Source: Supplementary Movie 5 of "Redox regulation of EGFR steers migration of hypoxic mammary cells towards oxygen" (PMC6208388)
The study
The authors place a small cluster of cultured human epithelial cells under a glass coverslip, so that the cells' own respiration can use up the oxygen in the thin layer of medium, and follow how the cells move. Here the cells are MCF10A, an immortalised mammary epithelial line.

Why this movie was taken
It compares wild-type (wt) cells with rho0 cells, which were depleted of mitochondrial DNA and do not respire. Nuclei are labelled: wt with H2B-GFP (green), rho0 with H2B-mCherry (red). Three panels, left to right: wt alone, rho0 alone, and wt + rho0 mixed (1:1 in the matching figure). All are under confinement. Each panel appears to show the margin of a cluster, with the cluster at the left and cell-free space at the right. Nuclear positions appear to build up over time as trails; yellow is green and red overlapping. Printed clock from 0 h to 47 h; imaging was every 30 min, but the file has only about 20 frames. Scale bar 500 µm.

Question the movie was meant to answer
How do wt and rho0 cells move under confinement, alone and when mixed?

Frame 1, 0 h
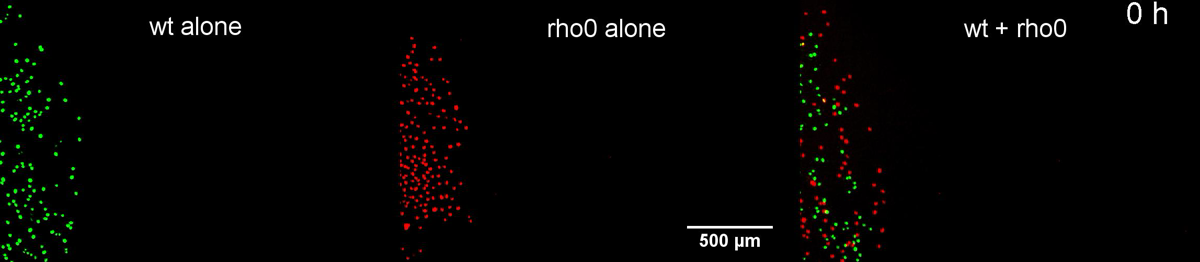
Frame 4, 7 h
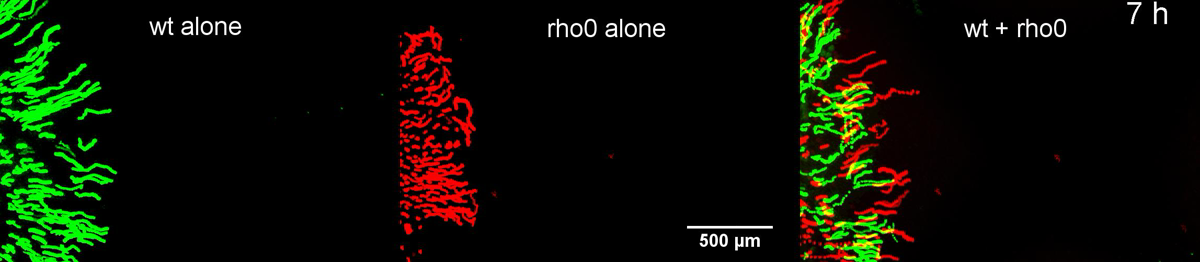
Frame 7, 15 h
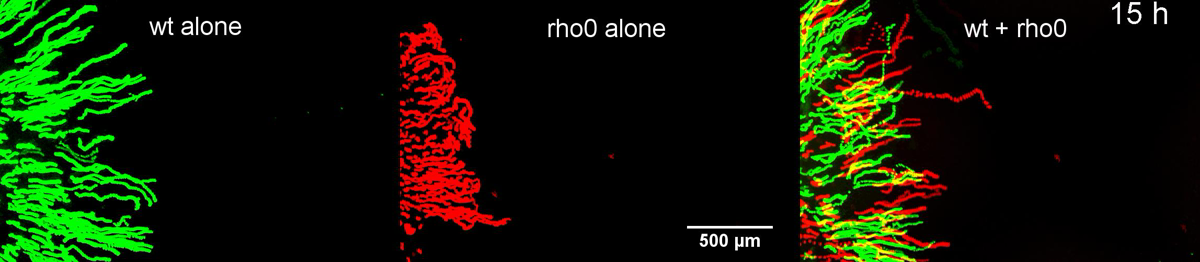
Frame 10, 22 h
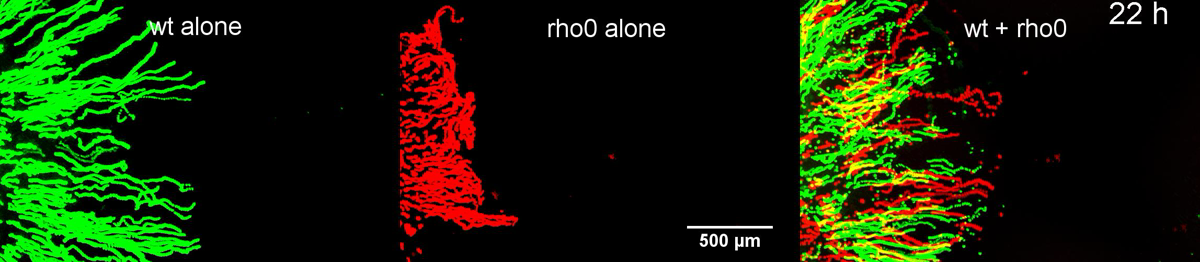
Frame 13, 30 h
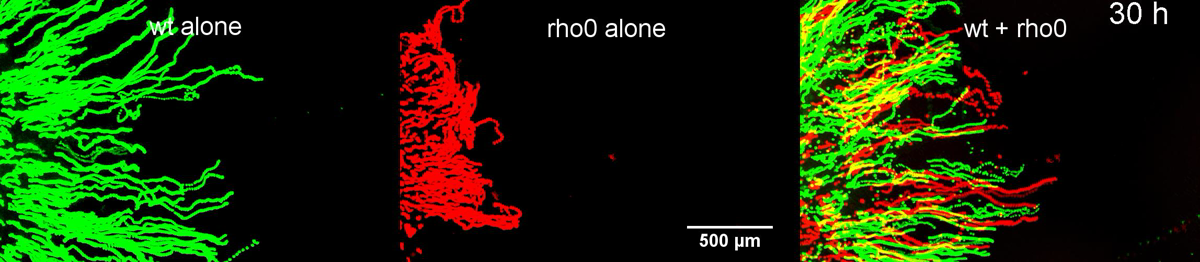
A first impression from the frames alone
Halving the respiring fraction hardly changes the speed of the front. Frames: the foremost front gains about 1 mm by 30 h and about 1.4 mm by 37 h in both wild-type alone and the mixture, although only about half the mixed cells respire and wild-type nuclei do not look denser there. Inference: if the cue is respiration-made, front speed may saturate with oxygen consumption. A small number of respiring cells could be enough, or speed could be set by cell motility once the gradient passes a threshold. Alternatively, rho0 cells may contribute through secretion or contact, or total cell density may matter more than respiration.

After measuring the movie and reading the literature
Half the oxygen-users, a modestly slower escape
In one filmed mixture where about half the cells could not use oxygen, the escaping edge lagged in the first 15 hours by some measures but by 30 hours had covered roughly 80-95% of the distance reached by normal cells, a comparison the paper already plots as cell speed and models of self-made oxygen gradients make unsurprising.

What is missing comes first: there is no titration, no oxygen map of the mixture, one field per condition, and no way to count normal cells at the late front. Saturation therefore cannot be tested here.

Cells trapped under a coverslip use up their oxygen and the outer ones crawl towards fresh oxygen. Cells without mitochondrial DNA (rho0) cannot make that gradient, yet follow it when mixed with normal cells. The first reader noticed that replacing half of the normal cells barely slowed the edge.

The numbers are right for the single foremost point: 1.06 mm by 30 h and 1.41 mm by 37.5 h in wild-type alone, 1.01 and 1.38 mm in the mixture, about 0.3 mm in rho0 alone. The dilution is also seen at the start: 95 wild-type nuclei alone against 45 plus 55 rho0 in the mixture, at similar density near the image edge.

The close match is partly luck. One isolated red trail sets the mixture's maximum from 15 to 30 h, and at 20 h over eighty stray dots appear in that panel only. By height, the mixture has advanced less in 9 of 12 bins by 30 h, 13% on average. A robust median front is 50% short at 10 h and 42% at 15 h, then 14-18% short from 30 h. A coverage front is 15% short at 15 h, 6% at 30 h, and ahead at the end; bin speeds are equal. So the safe statement covers only 30 h onwards: a modest shortfall, well under half. Early behaviour depends on the measure. Wild-type fronts in Movies 3 and 7 vary by a similar amount; none of the five movies opened has a mixture.

The paper plots the comparison. Fig. 2e, three experiments, shows near-identical directionality and wild-type speed of about 0.78 alone and 0.67 um/min mixed; from bars read by eye p is near 0.04. The passages read do not discuss dose. A legend reports a HIF1A gradient in the mixture; its image could not be opened.

The best explanation is inferred: a self-made gradient moves with its makers, so speed depends mostly on motility once the interior is hypoxic. In a Dictyostelium model, threefold lower oxygen use left ring speed unchanged, while in experiments ring formation took longer with fewer cells. Against it, folate experiments show chemotaxis falling with cell number.

One dilution cannot separate saturation from weak graded dependence. Titrating wild-type from 0 to 100% at fixed density, with oxygen imaging and replicates, would decide. Interest is low: the result is expected and already plotted.

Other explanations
1. Weak graded dependence, not saturation: about 55%, overlapping with the main explanation. For: 9 of 12 bins lower, robust median lower at every time, Fig. 2e wt about 0.78 alone vs 0.67 um/min combined (bars read by eye, p about 0.04 from summary values). Against: mean bin speeds equal; wt fronts in other movies vary as much.
2. Slower start then equal speed: about 35%. For: early robust deficit shrinks from 50% to 14%; Dictyostelium rings form later with fewer cells. Against: bin speeds equal already at 5-17.5 h, coverage deficit only 15% at 15 h; n = 1.
3. Insensitive measurement explains the apparent exact equality: about 50%; lone red trail and 20 h dots are seen.
4. wt fraction rises at the front later by growth or sorting: about 20%; not countable. Red trails are still among the foremost at 37 h.
5. rho0 help by secretion, acid or contact: about 10%. rho0 acidify more; alone they do not advance.
6. Total density alone sets speed: excluded as sufficient, since rho0 alone was denser (132 nuclei) and hardly moved.

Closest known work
Nearest: PMC8378850 (opened in passages), Dictyostelium, same kind of confinement assay. Simulated threefold lower oxygen use did not significantly change ring speed; the simplest wave-speed formula omits oxygen consumption, though a two-threshold variant does not; ring formation time falls with cell number. Differs: amoebae, simulation, no non-respiring partner.
PMC7066204 (opened): self-generated gradients described as robust to population until too few cells remain; yet at ordinary folate level real cells show a simple fall-off with number, with significant differences for the lowest and highest two populations. Cuts both ways.
PMC4794234 (opened): attractant-depletion waves. PMC12403085 (opened, only abstract-level passages): mixed immune cells. PMC9667613 (opened): same group, tumour cells; no mixture in returned passages. PMC6208388: source.
Left as new: only an uncontrolled, single-dose experimental hint of the same tolerance in human epithelial cells.

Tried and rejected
Automated fronts in the phase-contrast movies: first attempt unusable for confined panels; the motion version worked for Movie 7 but not for Movie 3 +C row bins, so views were used. Whether the 20 h dots are a displaced copy: inconclusive. Green trail area as a proxy for wt fraction: rejected, trails overlap and accumulate. Slower start in the mixture: seen in the robust median (-50% at 10 h), not in bin speeds, so left as a rival and not claimed. Opening Supplementary Fig. 6 images: refused. Literature searches: checks.

